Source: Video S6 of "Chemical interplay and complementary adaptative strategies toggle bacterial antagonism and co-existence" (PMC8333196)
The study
The authors grow two plant-beneficial bacteria, Pseudomonas chlororaphis PCL1606 (Pcl) and Bacillus amyloliquefaciens FZB42 (Bamy), as neighbouring colonies on agar, film them, and test which molecules and genes shape how the two behave towards each other.

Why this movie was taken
It pairs wild-type Pcl with GlpK S166L, a spontaneous Bamy isolate with a point mutation in glycerol kinase, for comparison with a film of wild-type Bamy beside Pcl. Brightfield (DIC) time-lapse on an inverted microscope, 4x objective, tiled images merged into one view; no fluorescent marker, so grey level reflects only how the colonies transmit light. Pairwise spots are routinely 0.7 cm apart on King's B agar (glycerol is its main carbon source); films at 28 °C. One panel, two colonies side by side. The wild-type figure has Bamy left and Pcl right; the sides are not stated for this movie. Images typically every 20 min; title says 72 h, no printed clock. Scale bar unlabelled, probably 2 mm as in the matching figure.

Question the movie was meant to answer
How do the edges of the two colonies, and the space between them, change over time when the Bamy colony carries this GlpK mutation?

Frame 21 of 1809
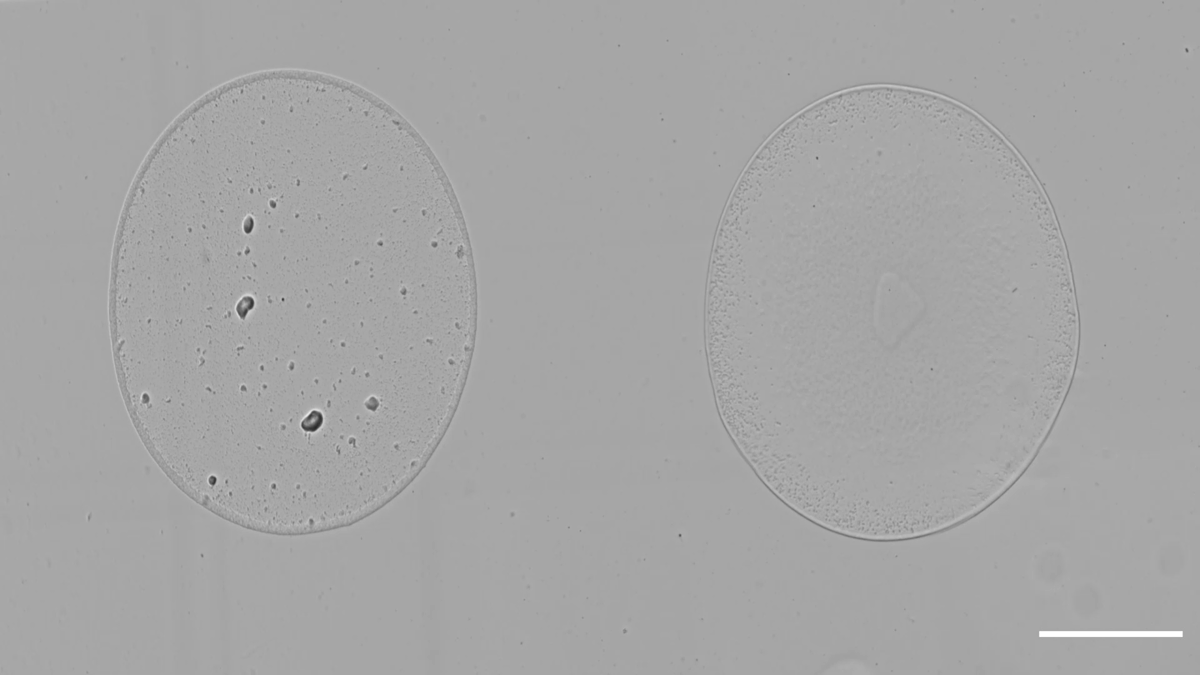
Two spots of soil- and root-associated bacteria sit on one agar surface, close enough to affect each other through diffusible compounds and shared nutrients before their cells touch. Published work from this study shows that *Bacillus* makes bacillaene, which holds back *Pseudomonas* growth by acting on its translation factor FusA, while pseudomonads of this group secrete antimicrobials of their own.

GlpK phosphorylates glycerol, feeding it into central metabolism and lipid synthesis. The same study links GlpK mutations to lower membrane permeability and broad antimicrobial tolerance, so the film tests whether S166L lets Bamy hold or advance its edge beside Pcl.

At this early point both populations are thin, translucent films still confined to near-elliptical inoculation footprints, with smooth margins that probably mark where each drop dried. The left spot holds scattered clumps, a few of them large, in an otherwise sparse lawn, while the right one is finer-grained, with more texture toward its rim. Clumping and chaining fit *Bacillus*, so the left spot is probably the mutant, as in the wild-type layout; later growth must confirm this. The gap, roughly 3 mm if the bar is 2 mm, holds no visible growth, and neither facing edge is distorted, so no interaction is detectable yet.

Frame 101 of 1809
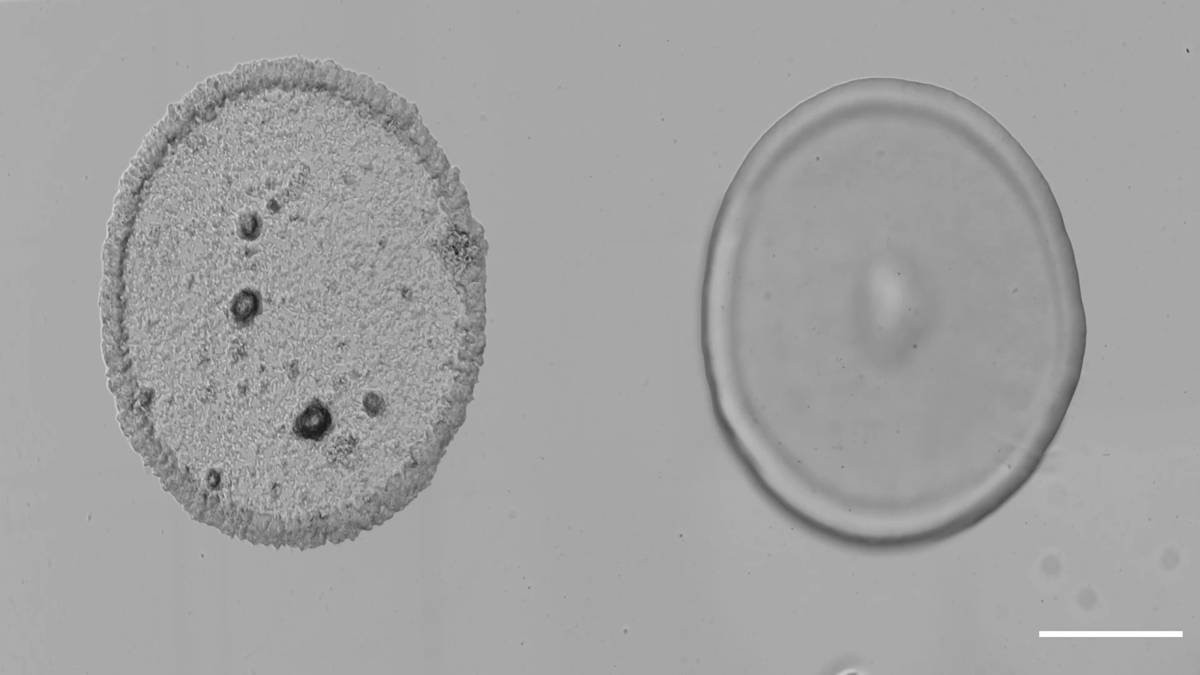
Both populations have left lag and are growing, with little visible change at first, then rapid thickening and, for the left colony, edge advance that is fastest at the end. The left lawn fills into a coarse, ropy mesh, and its once-smooth margin becomes a toothed fringe that pushes past the drop line by roughly 0.15 mm on all sides. Chained cells that stay attached after division, buckling and pushing outward in bundles, probably produce this texture. The right colony instead becomes smooth and glossy with a thick, lens-like rim and barely widens, as expected of separate cells packing into a wet mound, with better nutrient access at the edge. These contrasting forms strengthen the reading of GlpK S166L on the left and Pcl on the right.

The gap narrows only slightly. The mutant's fringe faces Pcl much as it faces away, and the rough patch on that side grew from a clump already at the rim, so neither colony visibly inhibits or attracts the other yet.

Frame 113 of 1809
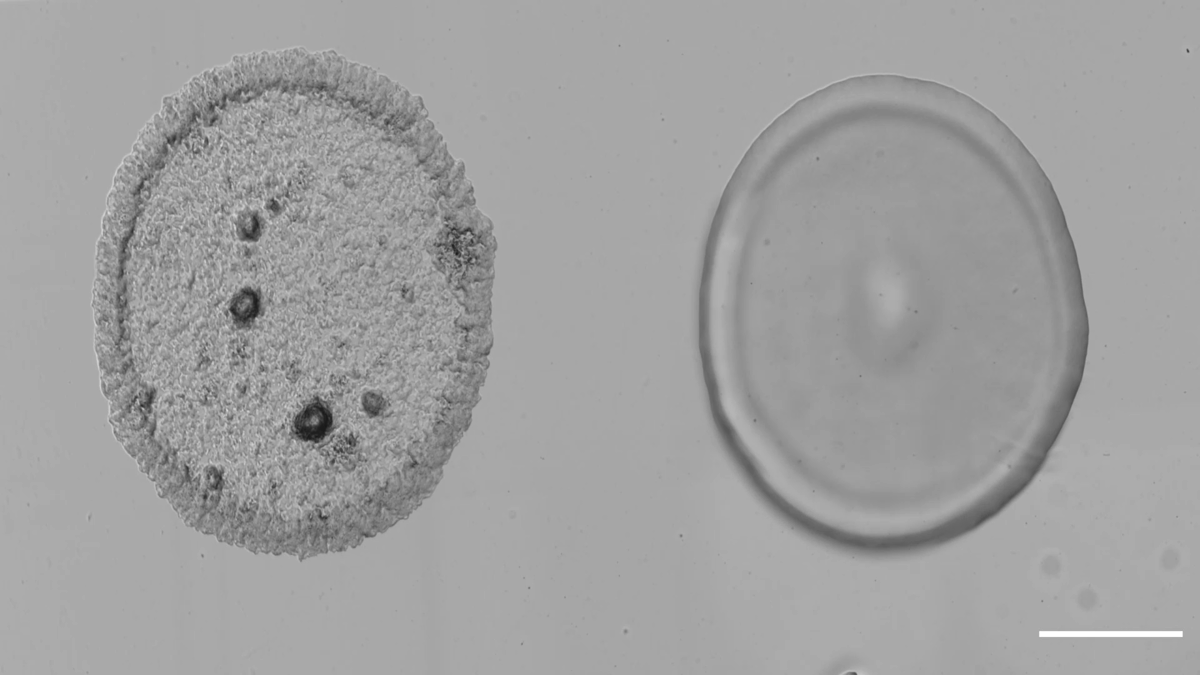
GlpK S166L is in rapid surface expansion: its toothed fringe pushes out about another 0.1 mm all round, within roughly half an hour if 72 h is spread evenly over the film. The fringe also thickens into a corrugated band of blunt, crowded lobes, while the interior mesh coarsens and fills its gaps. This fits chains that keep elongating throughout the lawn: confined interior chains probably buckle and pile up, whereas those at the rim push onto fresh agar. The largest clumps barely widen, but smaller ones roughen and begin merging into the surrounding lawn, so the advance comes from the rim as a whole.

Pcl keeps its smooth, lens-like form and gains little width; it may be thickening, but transmitted light cannot measure this.

The gap narrows slightly, mainly through the mutant's growth. The mutant advances about equally toward and away from Pcl, so its edge is still driven by its own growth, with no detectable inhibition.

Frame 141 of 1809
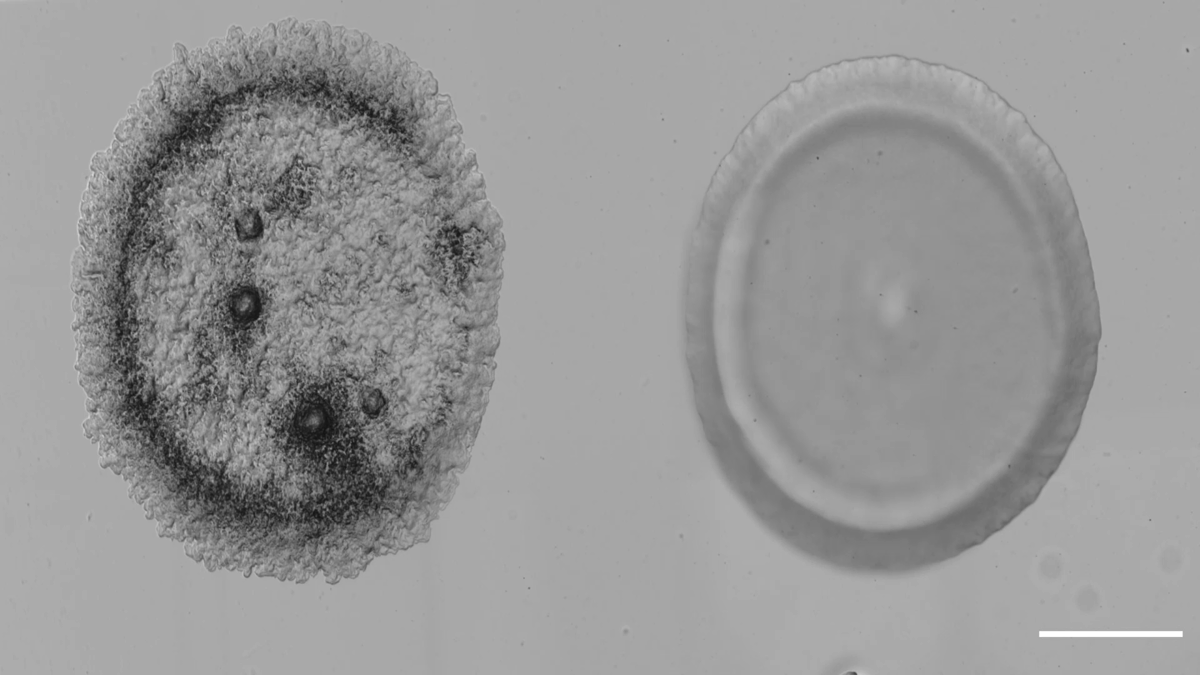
The mutant's outward growth has become uneven. Over roughly an hour, if 72 h is spread evenly, its fringe advances about 0.25 mm or more on the far side and along the flanks, but only about 0.1 mm toward Pcl. Dense, light-scattering material also builds up along the old drop line and around clumps, fastest at the end, and is weakest on the Pcl-facing side apart from the rim clump already there. Chain bundles probably buckle upward where the interior presses against the fringe, perhaps held together by matrix; spores or lysed cells cannot be excluded.

Pcl now leaves its drop line, sending a flat apron about 0.2–0.3 mm beyond its thick rim, toward the mutant about as far as away from it. The scalloped, radially furrowed upper margin suggests wet cell groups spreading at unequal speeds.

Both edges narrow the gap to about 2.5 mm. The mutant's weaker facing side may be the first sign of Pcl's diffusible products or nutrient competition, though uneven seeding could also explain it.

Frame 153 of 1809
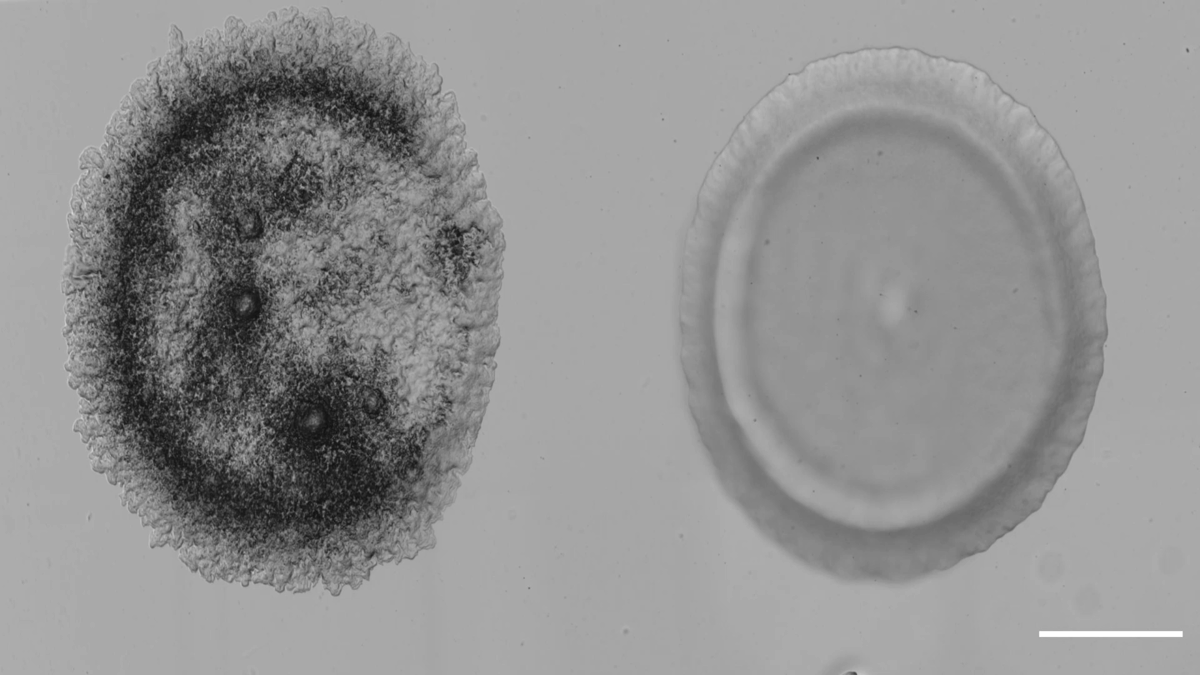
GlpK S166L's asymmetry sharpens: over about half an hour, if 72 h is spread evenly, its far side and both ends advance another 0.1 mm or so, while its Pcl-facing edge almost stalls. Dense, light-scattering growth also spreads inward from the old drop line and outward from the clumps until these zones merge. The smaller clumps lose contrast as the surrounding lawn catches up. A broad facing sector stays paler and ropy, so both rim advance and lawn thickening lag there.

Having both lag on the same side strengthens the case for a diffusible influence from Pcl, perhaps secreted antimicrobials or local depletion of glycerol and other nutrients. A sparser inoculum there could still contribute, since the dense zones partly follow the original clumps.

Pcl's apron widens nearly evenly by 0.05–0.1 mm, with at most a slight lag toward the mutant, so no clear restraint by *Bacillus* shows. Pcl now accounts for most of the small gap closure, leaving nearly 2.5 mm.

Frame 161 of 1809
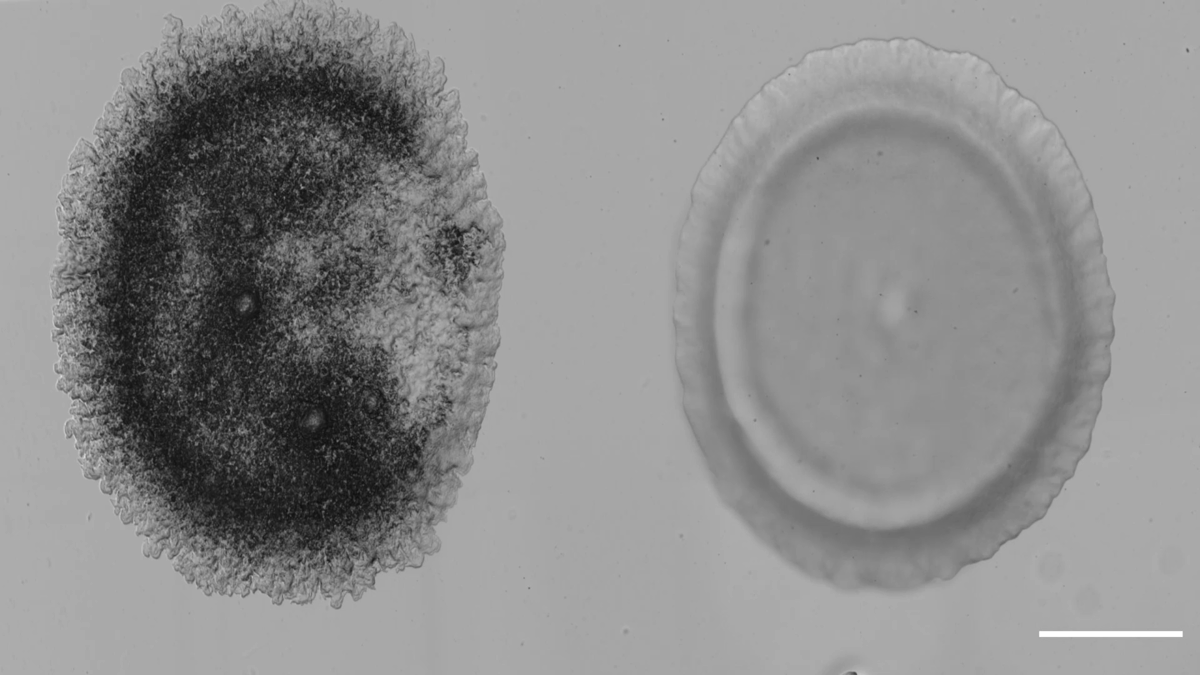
GlpK S166L keeps thickening almost everywhere except beside Pcl. Dense, light-scattering growth fills the pale interior on the far side and spreads over most of the lawn, swallowing the smaller clumps and backing into the corrugated fringe. In roughly 20 minutes, if 72 h is spread evenly, the far edge and lower end advance another 0.15–0.2 mm as longer, more radial lobes, while the Pcl-facing edge is essentially stationary.

The paler, ropy facing sector shrinks only from its inner side. The rim clump there barely spreads, whereas clumps elsewhere were soon surrounded by dense growth. This makes sparse seeding a weaker explanation and favours a diffusible effect, probably Pcl antimicrobials or competition for glycerol and other nutrients. The film alone cannot separate these, or show how much the mutation tempers the effect.

Pcl's apron still advances all round, but by 0.1 mm or slightly more on its outer margins and only about 0.05 mm toward the mutant. This is a first hint that *Bacillus* products, or nutrients already drawn down between the colonies, slow Pcl too, although over one short step the difference is small. Pcl alone brings the gap to about 2.4 mm.

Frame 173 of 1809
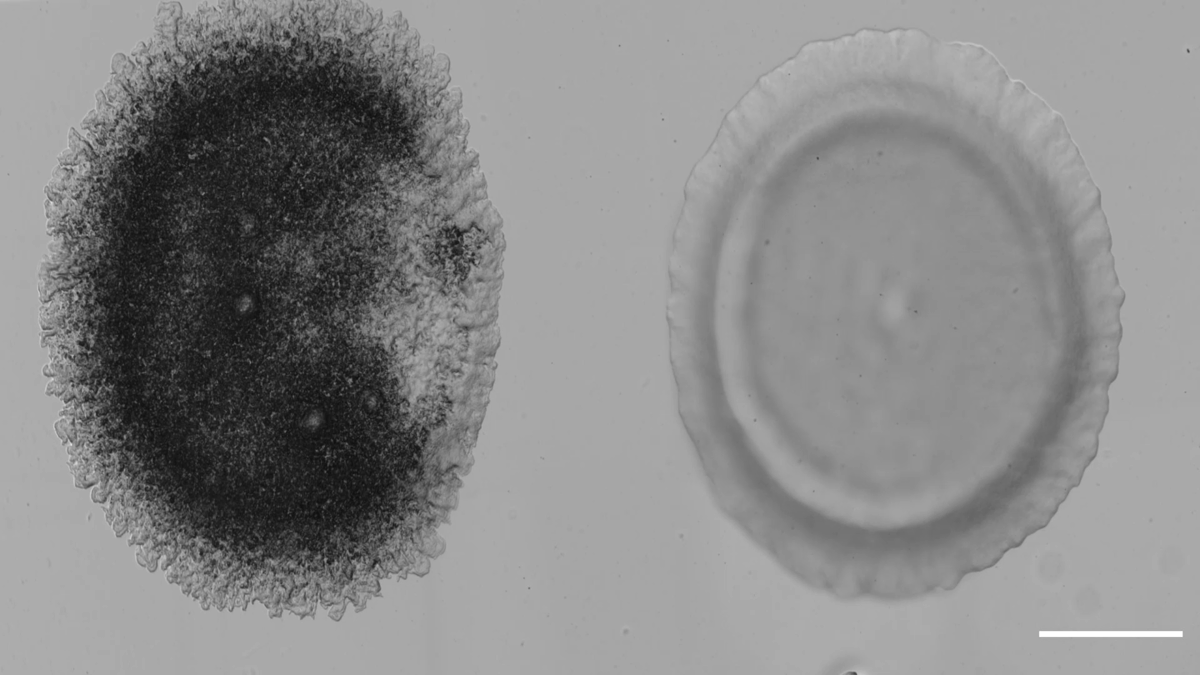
GlpK S166L is splitting into a thickening body and a nearly arrested sector facing Pcl. Dense, light-scattering growth fills most of the remaining pale interior and spreads into the far-side fringe, which advances about another 0.2 mm, as does the lower end. The Pcl-facing edge does not measurably move.

The interior grades from dense to pale toward Pcl, and the remaining pale zone shrinks only slightly from its inner side. This fits a diffusible influence that weakens with distance, such as Pcl antimicrobials or depletion of glycerol and other nutrients. Near the edge, the ropy folds and rim clump keep their shape and place, suggesting slowed growth rather than wholesale lysis or retreat. Cell viability, however, cannot be read from transmitted light.

Pcl's apron again widens by a little over 0.1 mm on its outer margins but only about 0.06 mm directly opposite the mutant. The facing lag has now repeated, which makes mild restraint by *Bacillus* products or shared nutrient depletion more likely than chance. Pcl's advance alone narrows the gap to just under 2.4 mm.

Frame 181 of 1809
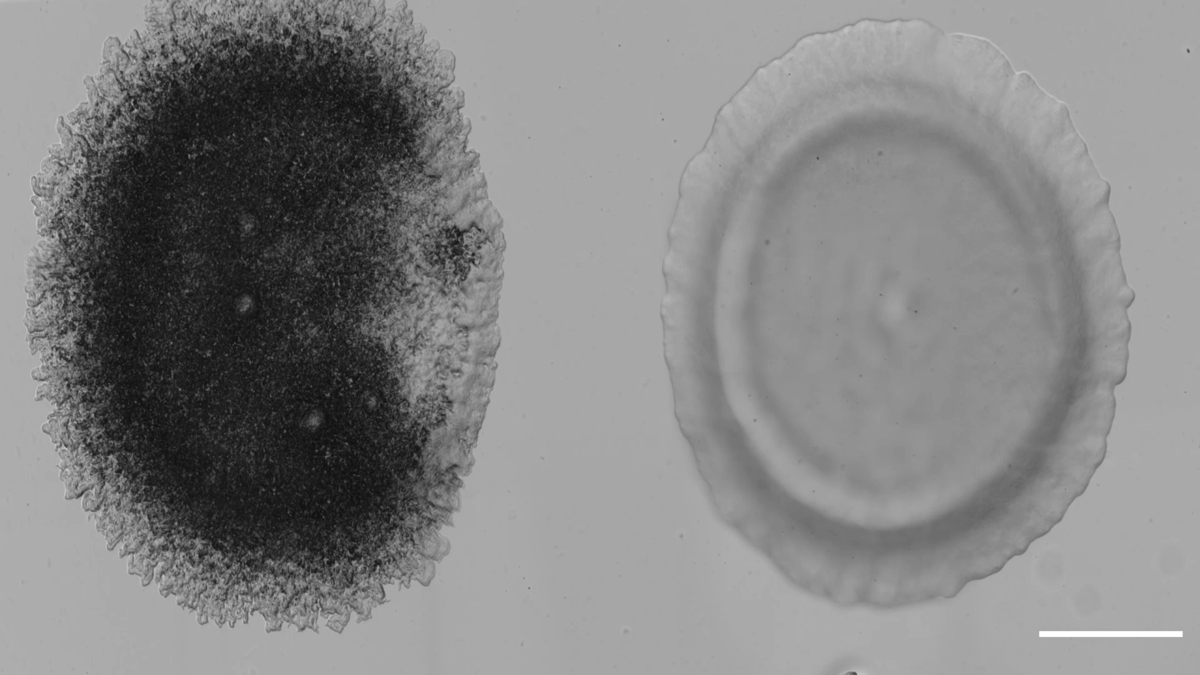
GlpK S166L keeps growing wherever it lies farthest from Pcl. The far-side and lower lobes advance another 0.15–0.2 mm in about 20 minutes, if 72 h is spread evenly, while the Pcl-facing edge again does not measurably move. Because the interior clumps keep their positions as the fringe moves out, the expansion probably comes from chains elongating across the whole fringe, not from the lawn sliding.

Dense growth now fills the last pale patches in mid-colony and thickens the inner fringe. It also speckles the inner margin of the pale facing sector, so cells there still accumulate slowly. This fits graded growth slowing better than a sharp killing zone, but does not separate Pcl antimicrobials from nutrient depletion.

Pcl's apron widens by 0.1 mm or slightly more on its outer sides and somewhat less toward the mutant, so the facing lag persists without strengthening. Shared nutrient depletion or *Bacillus* products such as bacillaene could explain it, but Pcl still advances, narrowing the gap to about 2.3 mm.

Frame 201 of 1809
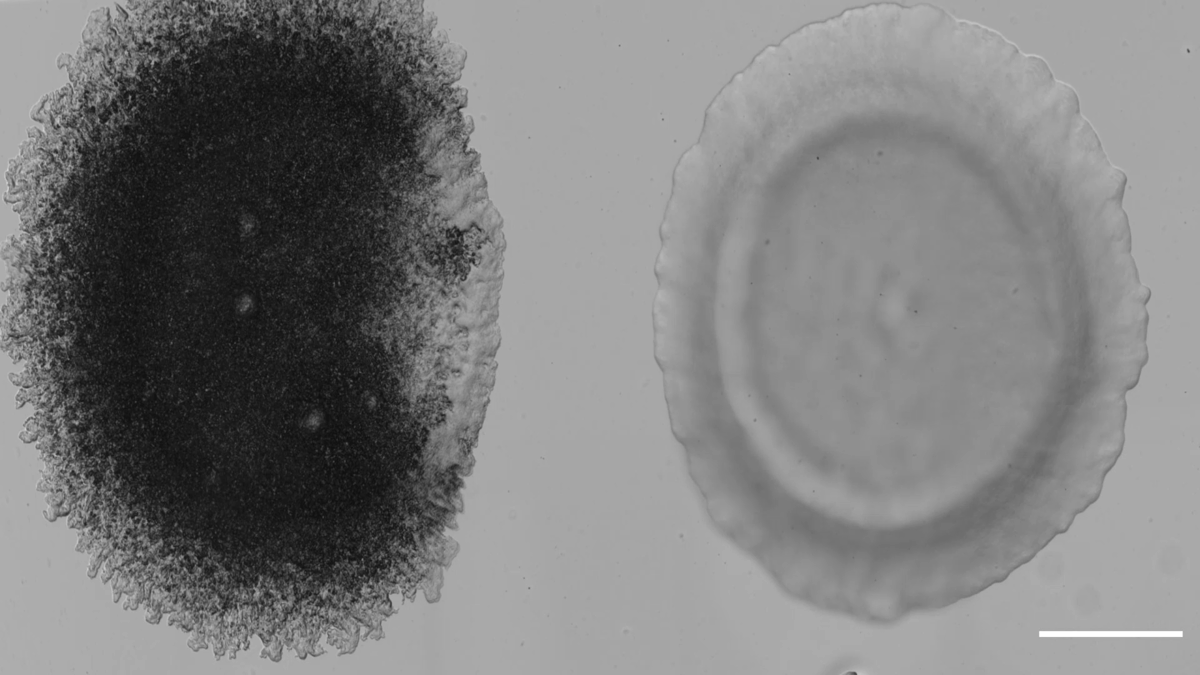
Pcl's restraint toward the mutant becomes plain. Over roughly 50 minutes, if 72 h is spread evenly, its apron extends about 0.2–0.25 mm on its outer margins but only about 0.1 mm toward the mutant. *Bacillus* products such as bacillaene, which holds back *Pseudomonas* growth in the published work, could cause this, but so could nutrients depleted between the colonies.

GlpK S166L remains far more lopsided: its far side and lower end advance about 0.3–0.4 mm, while the Pcl-facing edge stays put. Its dense body becomes nearly uniform, spreads outward behind the fringe, and erodes the pale sector from its inner side toward the rim clump. Cells in that sector therefore seem to keep accumulating slowly, while the outermost strip stays pale and ropy, consistent with inhibition graded with distance from Pcl.

Pcl's slower facing advance still accounts for the narrowing to about 2.1 mm.

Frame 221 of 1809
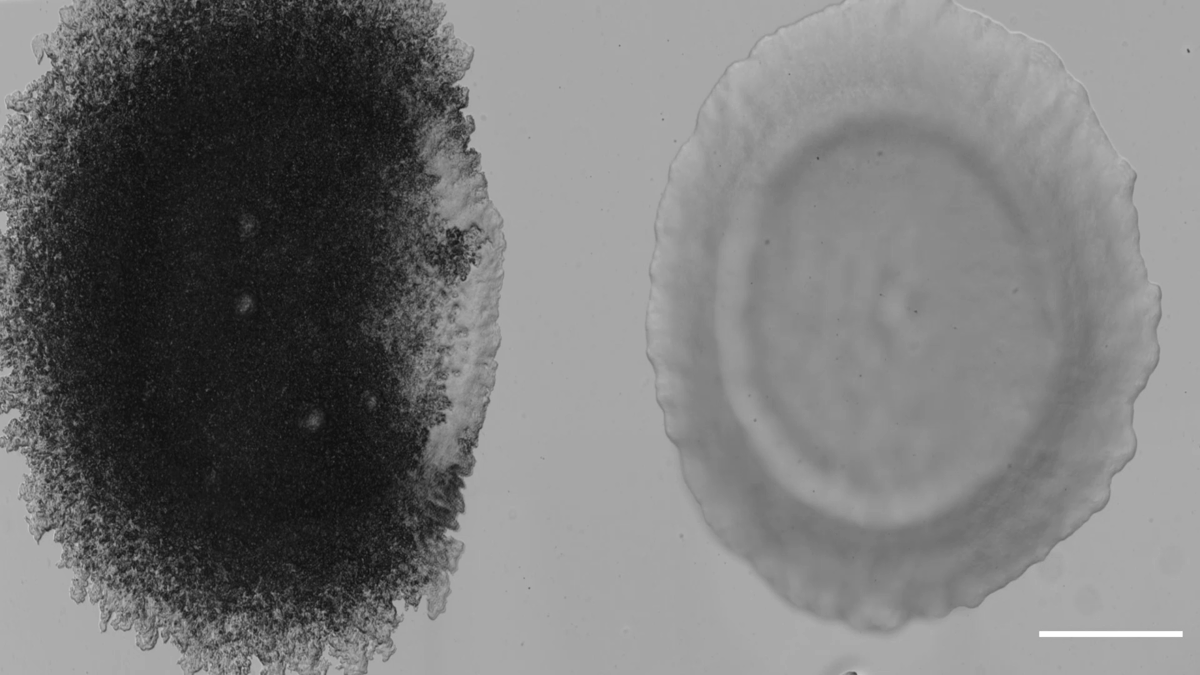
GlpK S166L now divides more sharply between a fast-growing body and an arrested strip facing Pcl. Over roughly 50 minutes, if 72 h is spread evenly, its lower far-side lobes advance about 0.25–0.3 mm, and the far tip and lower end run out of view, while the Pcl-facing edge again does not move. Dense growth follows the fringe outward and darkens the flanks at both ends of the pale sector, almost to the margin, so the inhibited zone is limited to the stretch nearest Pcl.

Within that sector, dense growth barely gains ground and the rim clump does not spread, so the slow accumulation noted earlier has nearly stopped. The outer strip looks slightly paler and smoother, perhaps from early cell loss or flattening, but the change is small and lysis cannot be inferred.

Pcl's apron advances about 0.15 mm on its far side and 0.1 mm toward the mutant. Its restraint therefore remains mild, and Pcl alone narrows the gap to about 2 mm.

